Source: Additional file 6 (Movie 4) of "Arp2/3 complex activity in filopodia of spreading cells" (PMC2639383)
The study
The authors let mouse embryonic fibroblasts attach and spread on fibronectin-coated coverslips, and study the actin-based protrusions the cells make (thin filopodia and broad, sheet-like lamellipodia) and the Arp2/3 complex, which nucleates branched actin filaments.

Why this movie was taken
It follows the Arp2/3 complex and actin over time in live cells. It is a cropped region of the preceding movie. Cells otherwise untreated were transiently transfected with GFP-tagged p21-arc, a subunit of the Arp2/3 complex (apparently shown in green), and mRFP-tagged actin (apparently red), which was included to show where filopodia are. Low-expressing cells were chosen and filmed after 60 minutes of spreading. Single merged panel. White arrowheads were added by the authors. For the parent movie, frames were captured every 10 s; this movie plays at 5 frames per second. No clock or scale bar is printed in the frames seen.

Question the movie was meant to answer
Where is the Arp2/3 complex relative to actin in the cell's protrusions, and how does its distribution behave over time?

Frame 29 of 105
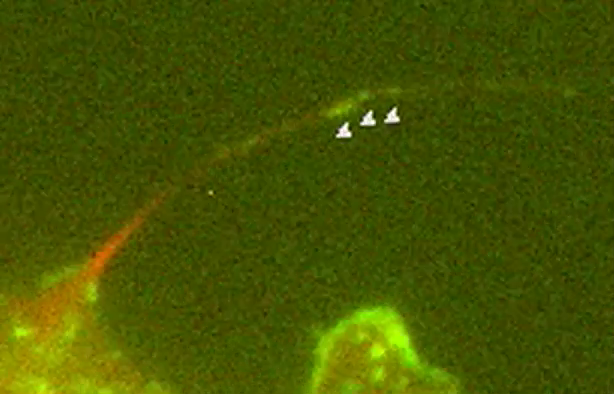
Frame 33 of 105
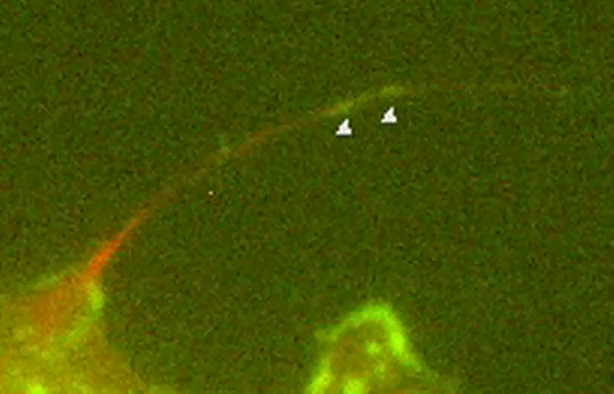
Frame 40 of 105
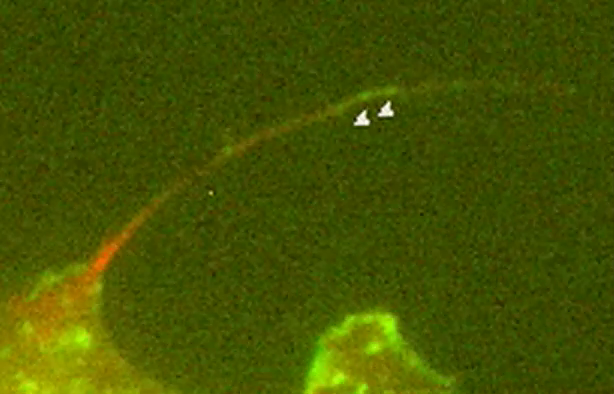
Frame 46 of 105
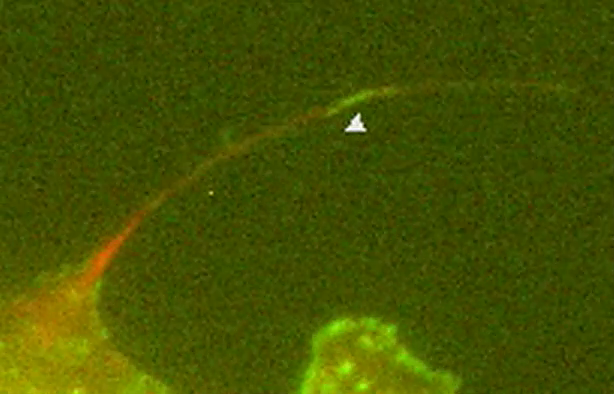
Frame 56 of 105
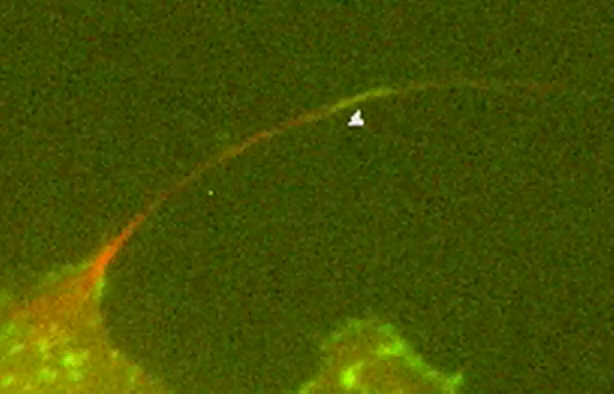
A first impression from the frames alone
P21-arc repeatedly regathers farther out on the shaft after moving inward, giving a saw-tooth within one favoured stretch. Seen: after inward movement to about frame 27, signal shifts to an outer site in frames 30-42. After the inward step of frames 45-49, a bright focus appears farther out at frame 57. Rearward flow alone cannot do this. Inference: rebinding at a fixed structure (side branch, adhesion, bundle end), outward transport as reported for Arp2/3 with integrin in myosin-X filopodia, or arrival of new complex from the distal shaft. The background does not predict a preferred zone.

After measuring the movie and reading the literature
Arp2/3 patch re-forms farther out on filopodium
On one long fibroblast filopodium, a patch of the actin-branching Arp2/3 complex drifted toward the cell together with local actin and then, in one clear case, faded and re-formed about 2 micrometres farther out within about a minute.

What cannot be tested comes first. There is no volume marker, no adhesion or myosin-X marker, and only one image every 10 s, so the cause of the outward steps is not shown. The evidence is one filopodium in one cell.

I straightened the filopodium and measured both colours along it, masking the authors' arrowheads. The p21-arc patch drifts inward in several legs at about 0.8-1.5 µm per minute, together with actin. Between legs the brightest point moves outward three times: frames 8-11, 37-41 and 54-58.

All three occur close to a refocusing of the microscope, so focus was the main worry. At frames 8-11 a second patch was also arriving from farther out. The shift the reader placed at frames 27-30 is mostly signal already present at frames 23-25 that dimmed with focus; the real takeover, at 37-41, is gradual and partly confounded. Only the third reset is clean. At matched sharpness the outer site rises by 36 units, against at most 10.9 in control stretches, and extra blur does not change the order. The patch re-forms about 2.1 µm farther out. The middle of the shaft shifts only -2 to -5 px, so the whole filopodium did not slide.

The reader was right that steady inward flow alone does not give this step. 'Repeatedly, within one favoured stretch' is weaker: landing sites differ by up to 2 µm, and no sustained reset follows in the last 47 frames.

My preferred reading is local re-formation of a branched-actin patch, at about even odds. The paper supports it indirectly: puncta appear and disappear in place, and labelled actin incorporates at Arp2/3 sites in fixed filopodia. Outward spread of the same material remains a serious rival, because at frame 56 three small peaks bridge the old and new sites. A moving bend or thickening is also possible, since red and green jump together; some of the red may be bleed-through.

The parent movie shows the same event, and none of four other filopodia kymographed there clearly repeats it.

The authors already report dynamic patches that appear, disappear and seem to move both ways. Figure 4 stops at 120 s, before the clean event. The nearest other work describes Arp2/3 moving to tips in myosin-X filopodia. What remains new is a measurement of one clean outward reset and the inward speeds: a modest detail of a known behaviour.

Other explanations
1. Outward spread or transport of the same material, including an actin wave or myosin-X-linked movement: about 25%. For: bridging peaks at f56; summed zone green was 1.9-2.0k at f51-54, dipped to 1.5k at f55, then 2.2-2.8k at f56-60, compatible with redistribution plus gain. Against: actin jumps too; the patch stops mid-shaft; no track resolved at 10 s. No myosin-X marker.
2. Moving bend, twist, buckle or thickening that brightens both colours: about 17%. For: both colours jump together (r=0.92); the centre line steps near the patch in parts of the movie; filopodia twist and buckle (PMC8960877). Against: green rises more than red relative to the neighbouring shaft. Not excludable without a volume marker.
3. Focus unmasking: about 5% for f54-58 (matched-sharpness test), but likely contributes to f8-11, f27-30 and f37-41.
4. Whole-shaft sliding: about 3%; mid-shaft texture shifts -2 to -5 px, not +32.
5. Green-to-red bleed-through: not excluded as part of the red signal (red/green slopes at other green puncta 0.40-0.46, at the focus 0.69). It would weaken 'actin moves too', not the green result.

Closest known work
Nearest: PMC2639383 (opened; source paper). Same: this movie, bidirectional and appearing/disappearing Arp2/3 patches coincident with actin. Left as new: the measured outward reset (1 clean event), inward speeds, and joint jump of actin.
PMC5651867 (passages opened): Arp2/3 at discrete shaft points and moved to tips in myosin-X-overexpressing COS7 filopodia. Differs: movement to the tip, tied to extension; no mid-shaft reset in the passages read.
PMC8960877 (passages opened): filopodial actin twists, buckles and flows inward (bead 150 ± 131 nm/s; here about 13-25 nm/s). No Arp2/3 patches in those passages.
PMC2910478 (passages opened): uneven actin-binding proteins along filopodia; no Arp2/3 resets in those passages.
PMC3206032 (search abstract only): Arp2/3 ventral actin waves in fibroblasts; not filopodia.

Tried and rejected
My first draft said outer starts cluster within 1 µm and recur every 3-8 minutes; the event count gives up to 2 µm and two intervals of about 5 and 3 minutes, so both were corrected. Focus as sole cause: rejected for f54-58 only. Missing or spliced frames: none found. Whole-shaft sliding: rejected from mid-shaft windows; basal red and distal green windows failed their own controls. The side nub is a poor landmark, as its peak alternates between 126-135 and 154-158. Patch widening as a mini-lamellipodium: no consistent widening. S5 kymographs carry key-frame compression steps. Literature searches found no report of this saw-tooth.

